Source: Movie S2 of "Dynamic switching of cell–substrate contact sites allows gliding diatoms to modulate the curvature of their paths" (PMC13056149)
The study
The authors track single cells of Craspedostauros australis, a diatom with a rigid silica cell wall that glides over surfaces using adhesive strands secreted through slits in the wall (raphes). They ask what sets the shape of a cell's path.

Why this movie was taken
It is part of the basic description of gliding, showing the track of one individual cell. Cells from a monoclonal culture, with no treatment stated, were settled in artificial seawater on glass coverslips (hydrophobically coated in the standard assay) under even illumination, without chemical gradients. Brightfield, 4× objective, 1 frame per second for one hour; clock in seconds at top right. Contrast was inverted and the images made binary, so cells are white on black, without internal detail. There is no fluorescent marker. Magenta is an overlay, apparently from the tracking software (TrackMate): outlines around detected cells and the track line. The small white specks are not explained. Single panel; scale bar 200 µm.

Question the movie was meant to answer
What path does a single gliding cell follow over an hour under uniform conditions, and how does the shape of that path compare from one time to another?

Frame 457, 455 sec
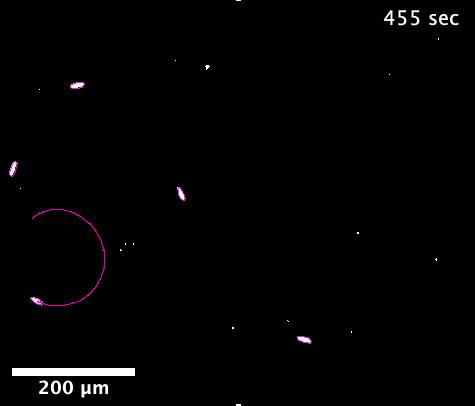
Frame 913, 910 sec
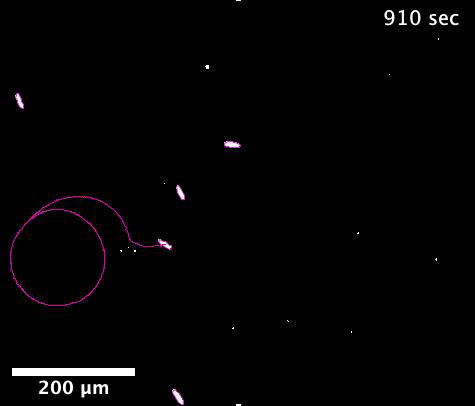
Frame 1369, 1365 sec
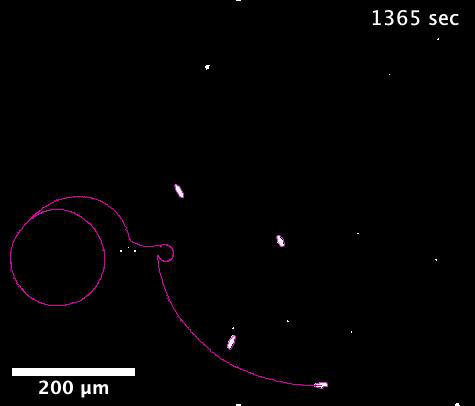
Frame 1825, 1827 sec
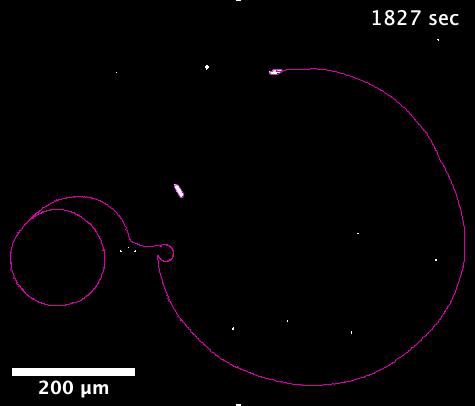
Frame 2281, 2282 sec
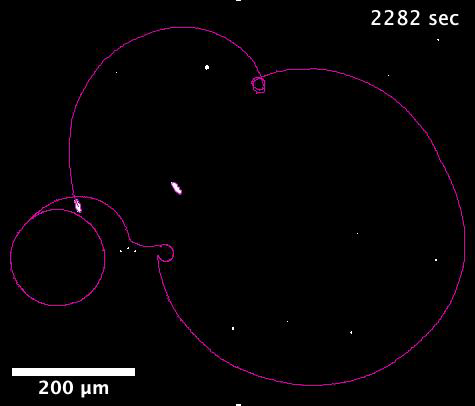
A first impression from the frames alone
Both tight loops may share one traction point, about a quarter of a body length ahead of the cell centre. Seen (notes): loop 1 has radius about 13-14 µm with the body pointing about 25° inward; loop 2 about 9-11 µm with about 45°. If a rigid body is pulled along its axis at a point d ahead of its centre, sin(angle) = d/radius. This gives d of about 5.7 µm and 7 µm, roughly the middle of the leading half of a 25 µm cell. Opposite ends lead in the two loops, yet both bend toward the same flank as the broad arcs. Inference: a loop may be the normal steering asymmetry exposed when the trailing half stops constraining the body, rather than a separate steering mode. The angles are rough, from a 4× binary silhouette.

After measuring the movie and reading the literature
Gliding diatom loops around one off-centre grip
In both tight loops of one tracked diatom, the rigid cell moves as if towed from a point about a quarter to a third of its length ahead of its middle, probably because only one half grips the glass, whereas in its own wide circles it moves as if guided at the middle.

Not testable first: Movie S2 has no contact imaging, so which half of this cell held the glass is inferred.

Craspedostauros australis cannot bend its silica wall. The first reader proposed that both tight loops in S2 are towed from one point in the leading half. The geometry is there in 2 of 2 loops of this one cell. I asked where along the axis sideways slip vanishes: 6.3 µm ahead of centre [5.5-7.3] in loop 1 and 7.3 µm [6.8-7.7] in loop 2; across thresholds and sub-segments, 5.2-7.8. Visible length is about 21.5 µm. Opposite ends lead and both loops bend to the same flank as the broad arcs, except for a short reversed bend before loop 1. The same method gives values within 1 µm of zero in 4 of 4 broad circles of this cell, so the offset is not a method artefact.

Elsewhere the picture is mixed. The S4 cell gives 7-8 µm as its radius opens from 13 to 40 µm, but 10-12 µm in wider arcs, not zero. S5 is weak, 5.1 [3.0-8.0]. S7, one cell and one looping episode, shows directly that one half lifts and one patch persists. There 12 of 13 rotation centres lie 7.6-10.6 µm toward the contact end, one at 14.8, and the contact end leads in 11 of 13; the patch centre is about 9.5 µm out. S6 could not be measured; S8 was only viewed.

One-half contact is therefore the likely cause in S2, by analogy with S7 and the paper's statistics. The reader's further idea is only partly supported. The two loops share a tow distance within error yet differ almost twofold in radius (13 against 7 µm), so distance does not set tightness. Same-flank bending does not discriminate, because raphe symmetry predicts it anyway. A leading grip is no rule: the paper reports contact lost in either half, and its Fig. 4 cell keeps the trailing branch attached.

The source paper already gives the explanation: tight turns are one-raphe-branch gliding, the body pivots around a short raphe segment, and Fig. 2 plots offset angle against curvature, from which the distance follows. I viewed Figs 2-4; Figs 1 and 5 and SI figure images I know only from captions. The nearest other paper opened describes pivots about the trailing end in other species.

What is left is a number, and a lead that the tow point stays put while curvature varies. With two or three cells and silhouettes, it is not a result.

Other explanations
(a) Both halves attached but pulling unequally or in opposition: would also slow the cell and could move d; not excluded in S2, which lacks contact data; about 10%. (b) Pivot about an anchored trailing end (the 'Pivot' state of PMC11962607): would put the centre behind; both S2 loops and most S7 rotations put it in the leading half; about 2% for these loops. A trailing grip does occur elsewhere (paper text and Fig. 4 caption), so 'ahead' is not a rule. (c) Silhouette or threshold artefact: same-cell circles give about 0 and thresholds change d by about 1 µm; about 3%. (d) Active zone shifting along the leading branch: may set the different radii; a 1 µm shift is within error, so untested. (e) The reader's 'normal asymmetry exposed, not a separate mode': same-flank bending fits but is also predicted by raphe symmetry under separate modes, so it does not discriminate; the paper reads the modes as discrete.

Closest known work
PMC13056149 (source, opened): nearest; same mechanism, offset-angle and curvature relation, and contact imaging; it only lacks an extracted tow distance. PMC11962607 (Bondoc-Naumovitz et al. 2025, opened as keyword passages): Pivot state, a partly adhered diatom rotating about its trailing end, modelled at half the cell length; differs in that the point here is in the leading half and inboard of the tip. PMC11420354 and PMC6517400: search abstracts only, not opened. The source's refs 33 and 38 (older active-zone work) were not read and may hold the same geometry. Left as new: only the number for d.

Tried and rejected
First segmentation lost the cell and was replaced. First S5/S4 tracking locked on scale-bar text or found nothing; the S5 retry was contaminated by the drawn trail; the later S5 version is still overlay-limited and counted as weak. S6 rotation-centre attempt failed: cell ends were not stable and turn totals of -776° and -570° are impossible for those arcs. S4 wide arcs (10-12 µm) may reflect a fixed yaw of a few degrees or a moved tow point; not resolved, reported as adverse. A wrong movie name cost one call (33). S7 poses refresh in jumps of up to 132°, so its rotation sense assumes jumps below 180°.

